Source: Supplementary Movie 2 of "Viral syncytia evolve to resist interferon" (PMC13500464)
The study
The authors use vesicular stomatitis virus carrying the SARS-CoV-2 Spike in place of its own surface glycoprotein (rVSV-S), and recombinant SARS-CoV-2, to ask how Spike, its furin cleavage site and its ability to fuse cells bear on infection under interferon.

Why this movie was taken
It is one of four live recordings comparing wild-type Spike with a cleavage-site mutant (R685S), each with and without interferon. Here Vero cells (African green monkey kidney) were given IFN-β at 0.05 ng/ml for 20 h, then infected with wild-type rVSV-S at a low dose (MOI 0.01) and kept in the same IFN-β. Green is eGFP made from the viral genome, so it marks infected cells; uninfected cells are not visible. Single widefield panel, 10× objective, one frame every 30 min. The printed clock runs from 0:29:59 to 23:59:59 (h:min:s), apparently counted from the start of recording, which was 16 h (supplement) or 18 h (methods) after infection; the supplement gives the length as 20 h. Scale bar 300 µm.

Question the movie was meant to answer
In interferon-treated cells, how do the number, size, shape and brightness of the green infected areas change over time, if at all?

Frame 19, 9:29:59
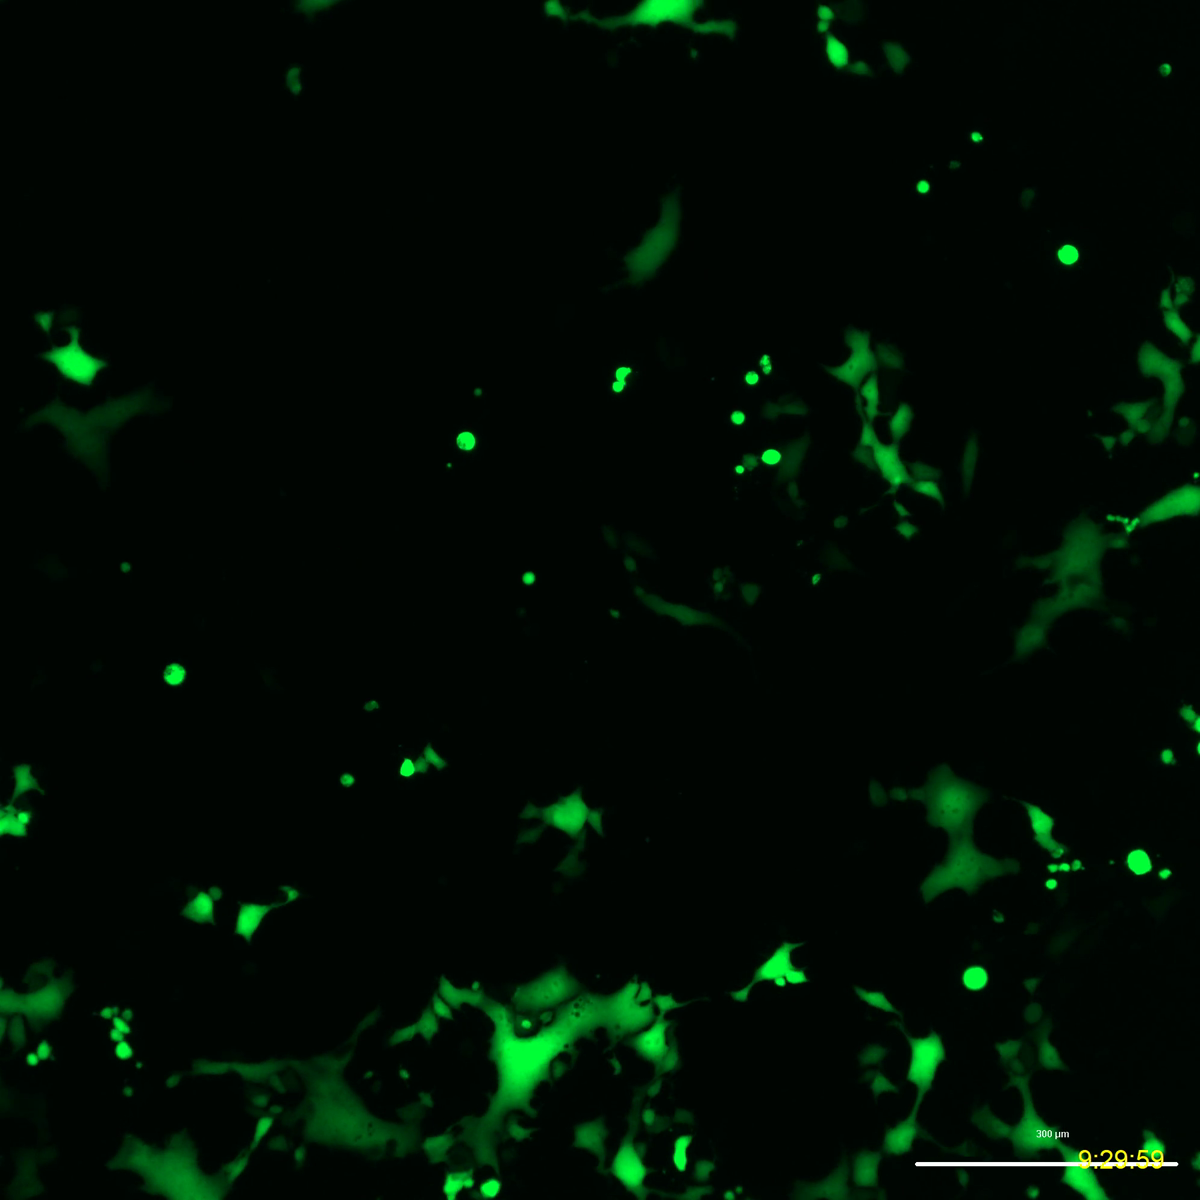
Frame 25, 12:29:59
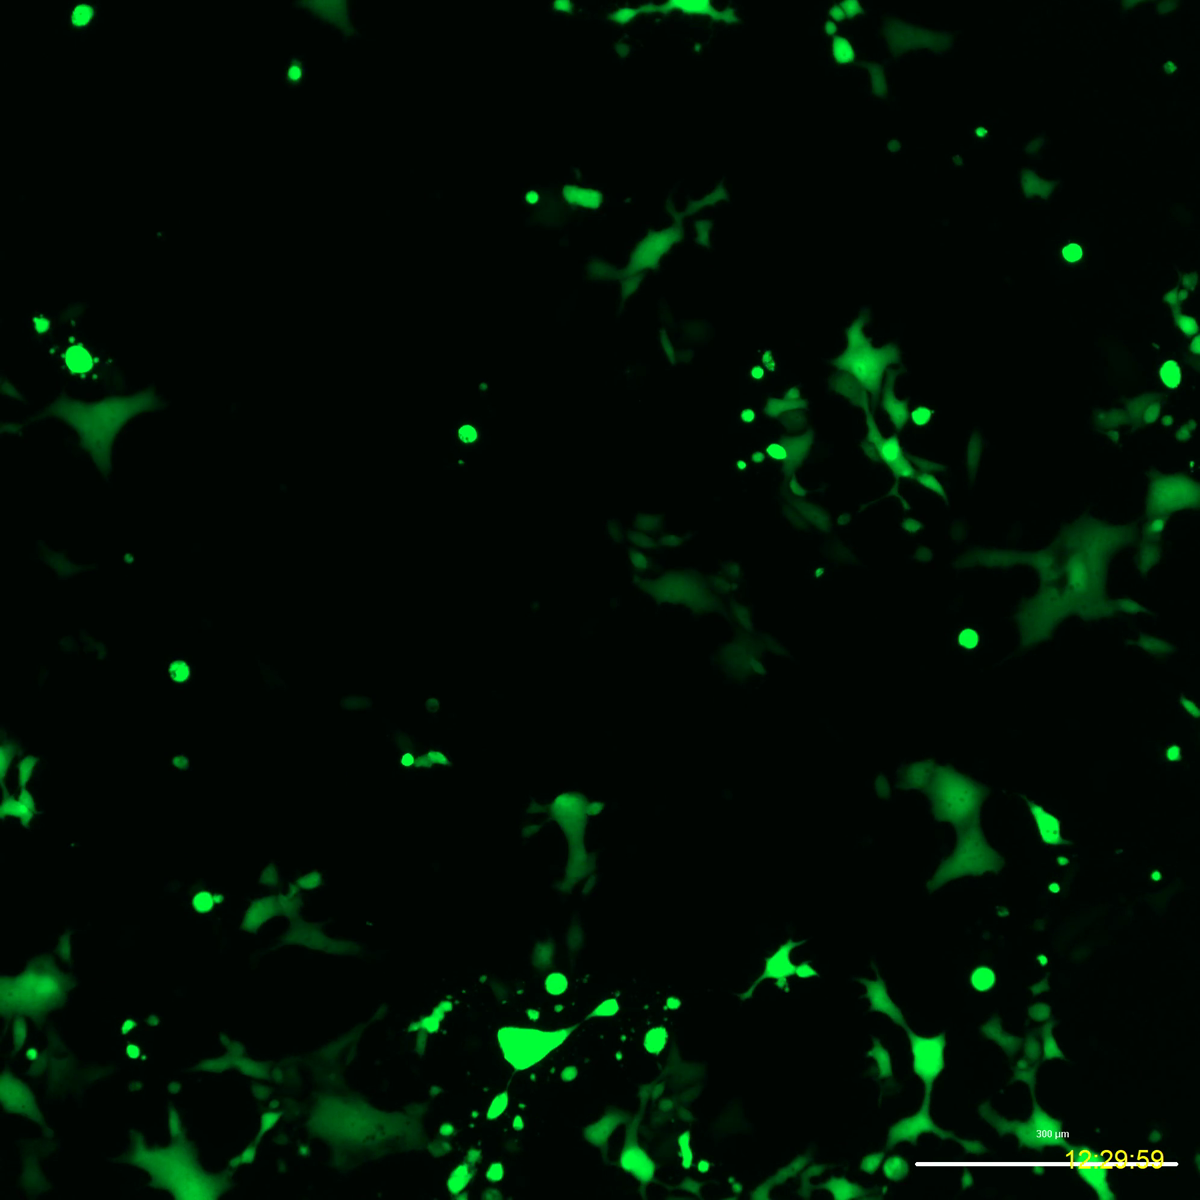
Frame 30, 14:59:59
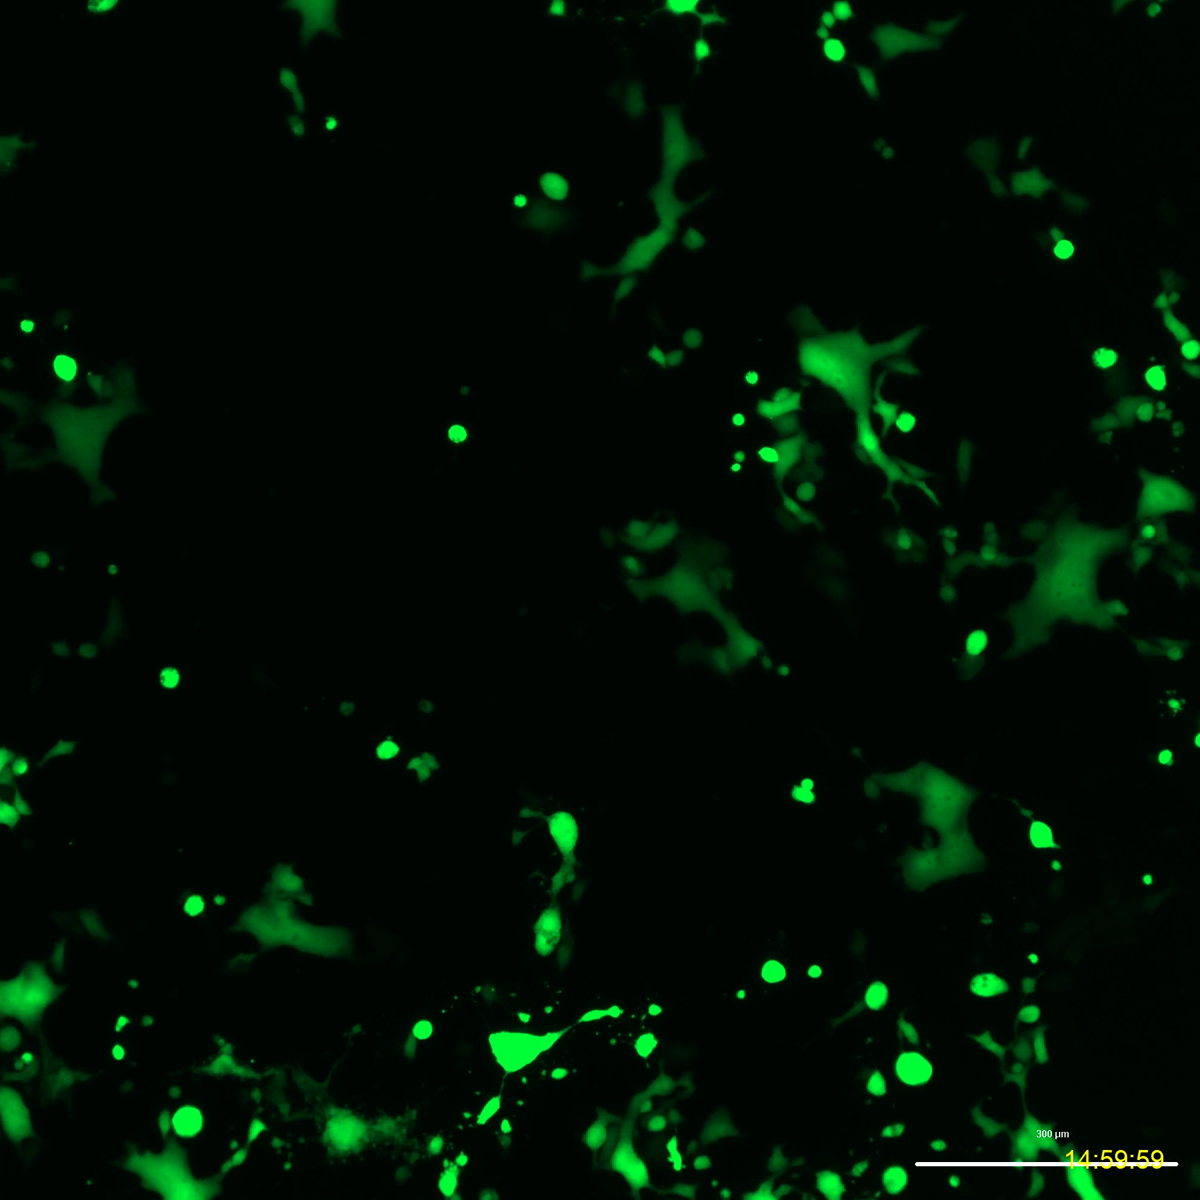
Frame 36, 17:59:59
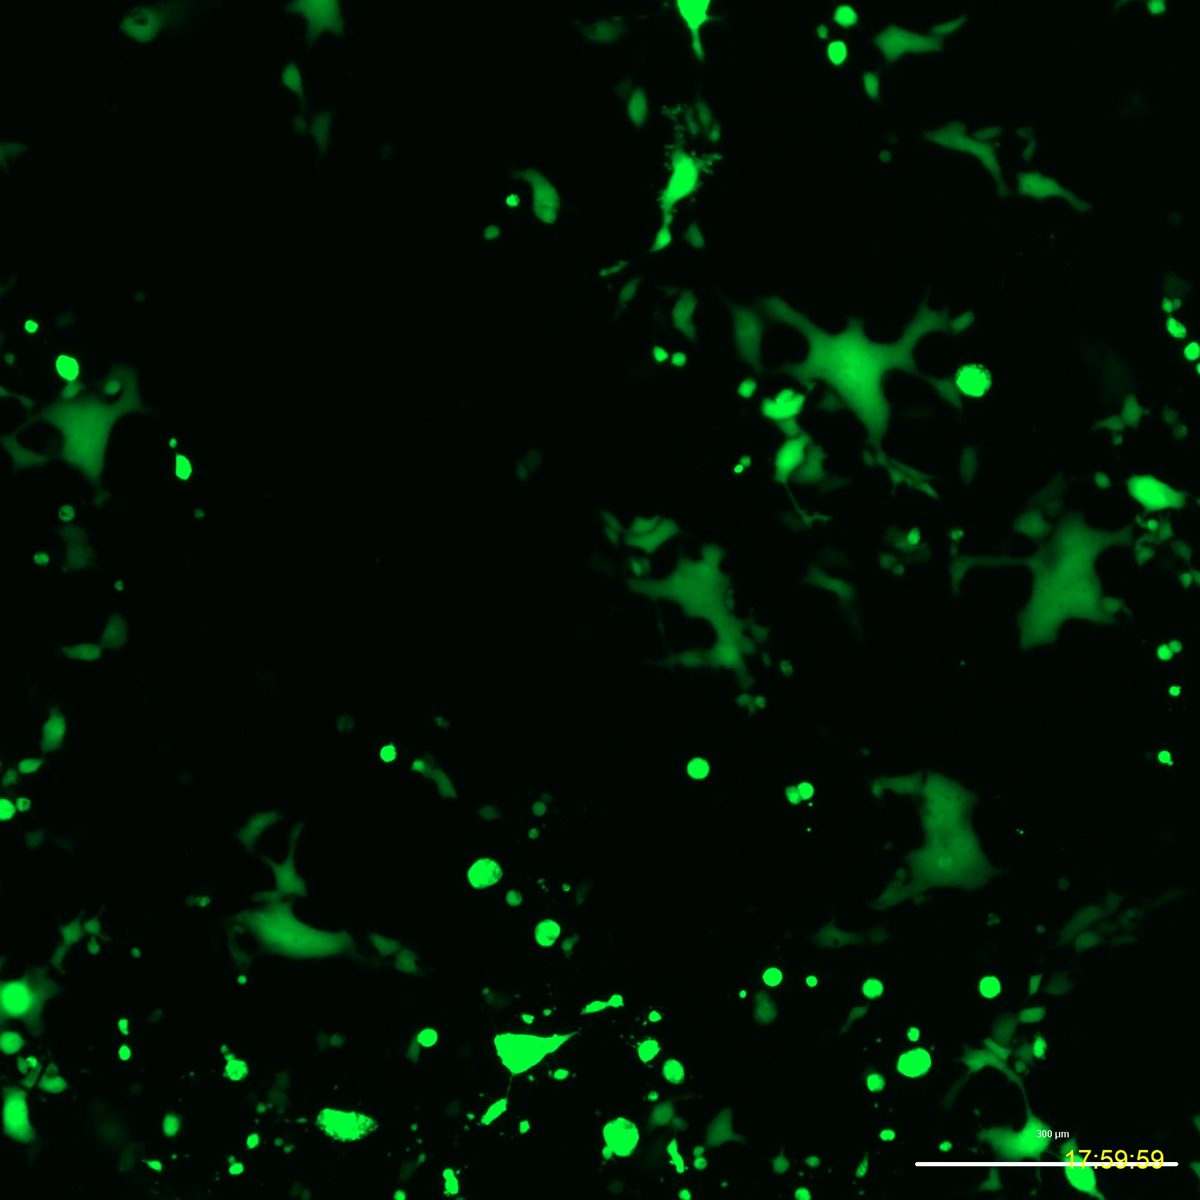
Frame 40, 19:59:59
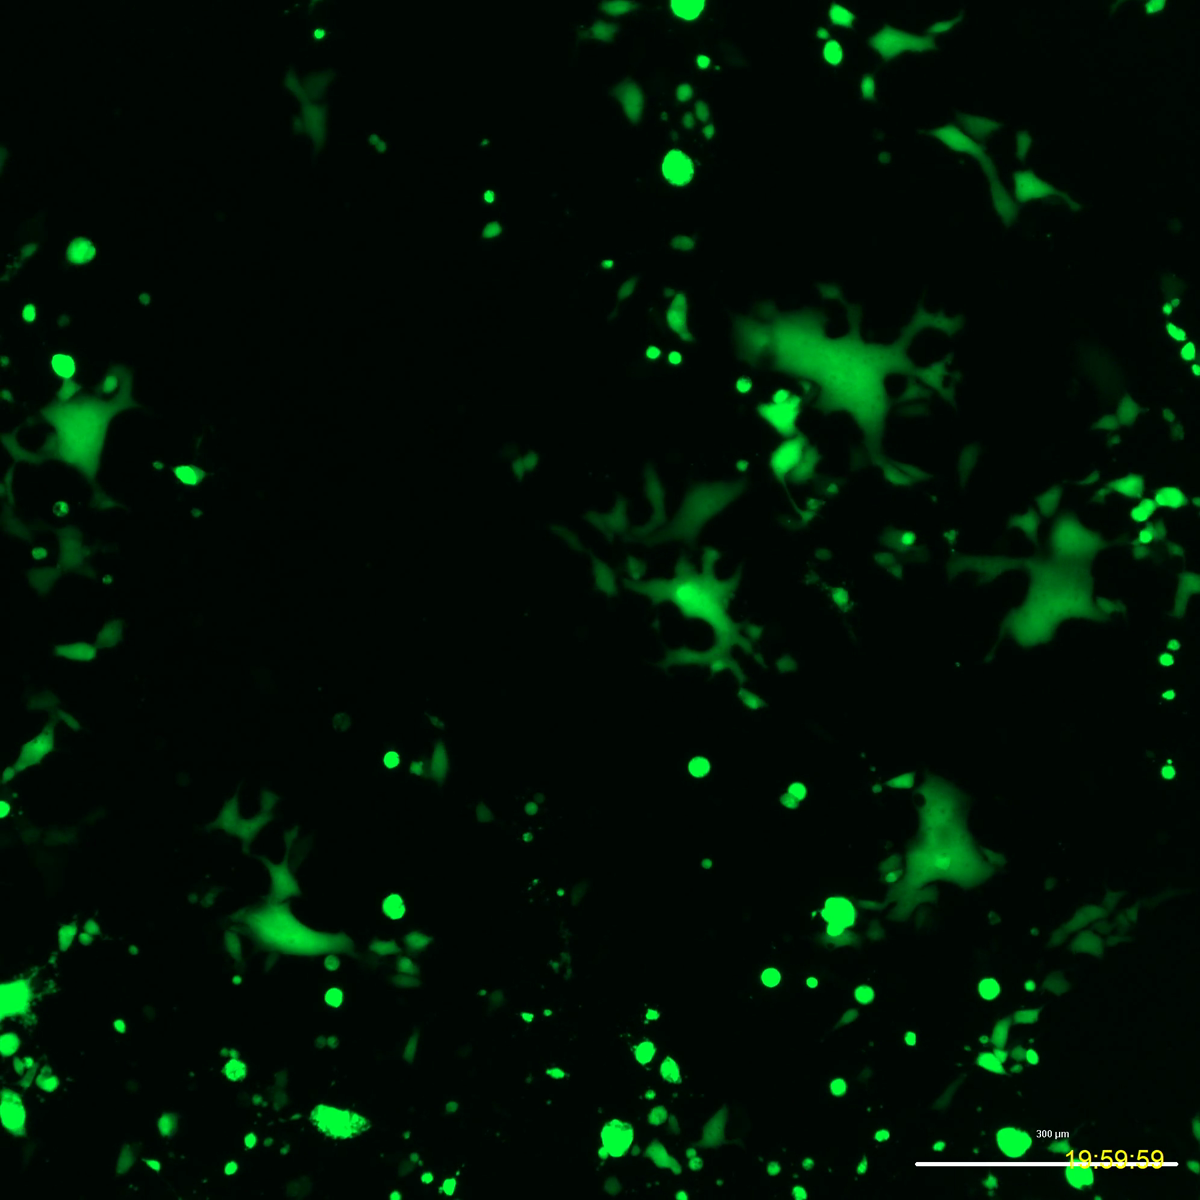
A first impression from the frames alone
A stable infected body collapses soon after it appears to fuse with a bright rounded cell. Frames: the star-shaped body stays spread and dim from about 6:30 to 12:30. At 12:30-13:00 a bright sphere lies just below it. By 13:30 that sphere is replaced by a dimmer, grainy body in line with the star-shaped one. By 14:30 the whole strand is ragged, by 15:00 it is two bright ends on a beaded thread, and later two separate spheres. Inference: fusion with a sick, rounded, virus-rich cell may have delivered death effectors or a large viral load, so fusion would transmit death as well as infection. That could explain why large foci have such different lifetimes. This is one event, and the body had already lengthened toward the dead focus.

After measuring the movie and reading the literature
Rounded infected cell re-spreads before neighbouring body collapses
In one event, a bright rounded infected cell re-spread, seemed to merge with a neighbour and touched another infected body, and both broke up about an hour later, but other bodies collapsed at the same time without such contact, so cause cannot be told.

What decides this finding cannot be tested here: there is no membrane marker, no death marker and only one event of a spread body collapsing after touching a rounded partner.

The sequence itself is real, but its central actor was misread. The sphere is the upper lobe of the large lower focus, which blebbed with that focus at frame 22 and rounded up by 25. A dim neighbour touching it brightens at 25 and is no longer separate at 26, when the sphere has grown and moved up. At 27 the sphere dims, enlarges and spreads towards the star body, whose foot has been advancing since about frame 21. The dark gap fills in one frame (row maximum 1 to 51). About an hour later both bodies bleb in the same frame, and by 32-33 they are separate spheres.

Fusion of the sphere with its neighbour is likely; joining with the star body is even odds, because a thin dim neck persists and the ends part again. Five sphere re-spreads were found, three here and two in the wild-type movie without interferon. Only in the index event did a neighbour visibly disappear, and one re-spread showed no gain of signal, so re-attachment without fusion is possible. None was seen with the cleavage-site mutant, but at the rate in Movie 1 only about 1.4 would be expected, so this is not a working control.

Did the merger transmit death? It cannot be told. Re-spread spheres clearly contracted again within about two hours in three of five cases, partly in one, and one stayed spread for at least 2.5 h. A bright compact body that merged and spread at 24-26 survived to at least frame 46. Large bodies also collapse without visibly joining a rounded partner: one near (370,1130) over the same frames, and a look-alike strand at the top at 34-38. The star body's head was already shrinking before contact although its total area was not, and its later rise in GFP is matched by the top strand. Coincidence is at least as good an account. That partner state explains the lifetimes of large foci is not supported.

The text and supplements read do not report this; main Fig. 2d,e could not be opened. Death passed by fusion is known for HIV as contagious apoptosis, and Spike syncytia are known to bleb and die. What is left is narrow: some rounded remnants may still merge and briefly revive. A membrane dye, a caspase dye and imaging every few minutes would test it.

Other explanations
1. Coincidence with a local wave of collapse (about 0.5 for the timing). For: without a visible rounded partner merging, the focus near (370,1130) contracts at 28-32 (area 6585 to 2690), and a look-alike strand near (650,200) at 34-38; the big lower focus collapsed at 21-23. The detector flagged 5 collapses in this movie, the index included; I looked closely at only some of the other four. Against: both touching bodies bleb in the same frame about 1 h after contact.
2. Collapse already under way in the star body (about 0.15). For: head area down 16% over 19-26 and head rounding to a cap at 24-26. Against: total area rose at steady summed GFP.
3. Contact or overlap without fusion with the star body (about 0.5). For: a dim neck persists (lowest row maximum 22-36 at 27-28 against peaks near 200) and the ends later separate. Against: the gap brightens and the strand blebs together.
4. Rounded cell re-attaching and spreading with no fusion. For: frame-17 event shows no donor and no GFP gain. Against, in the index event: the neighbour disappears at the same step.
5. Display or focus artefact (<0.05): nearby debris and the dead focus look unchanged over 26-28.

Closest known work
Nearest: PMC4558497 (opened at passages), a review of HIV Env syncytial apoptosis naming 'contagious apoptosis': infected cells about to die fuse with target cells and apoptosis passes quickly (cites Andreau et al. 2004, not opened). Same: the idea that fusion passes death. Differs: HIV Env/CD4 and healthy targets; here Spike, an already infected body, no death marker.
PMC8384103 (opened at passages): Spike/ACE2 syncytia grow, bubble and rupture by caspase-9/GSDME, with a live movie. Same: bleb and die. Differs: no rounded partner or re-spreading in the passages read.
PMC13500464 (source, opened): emetine-blocked donors still fuse; not dying spheres.
PMC2423469 (abstract opening only): ATM-dependent death of HIV Env syncytia.
Left as possibly new: brief re-spreading of rounded remnants of Spike-infected cells. Not found in the searches made, which match titles and abstracts only.

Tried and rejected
Spike dependence of re-spreading: not shown. Strict detector: 3 accepted events in 327 sphere-frames here, 0 in 718 (Movie 1), 0 in 132 and 0 in 19 (R685S); so wild-type Movie 1 also scored 0. Looser detector: 2 accepted in 755 (Movie 1), 0 in 449 and 98 (R685S). At the Movie 1 rate about 1.4 would be expected in R685S, so zero is uninformative. These are sphere-frames, not independent spheres.
Two of the five strict candidates here (frames 23 and 35) look like spheres drifting off. One flagged Movie 1 event was not viewed.
Integrated GFP as proof of mixing: rejected; spheres saturate, and the top strand rose 515k to 592k at collapse (33-35) without a sphere merger.
Body near (1080,610), bright object inside at 25-28, survived: not counted, may be a cell lying on top. If it merged, it speaks against a lethal effect.
Sphere at (967,650): summed signal up 64% at 28-29, stayed round; not counted.
Collapse detector needs large spread bodies and missed the big focus. A check of one single cell used a wrong box and gave no data.

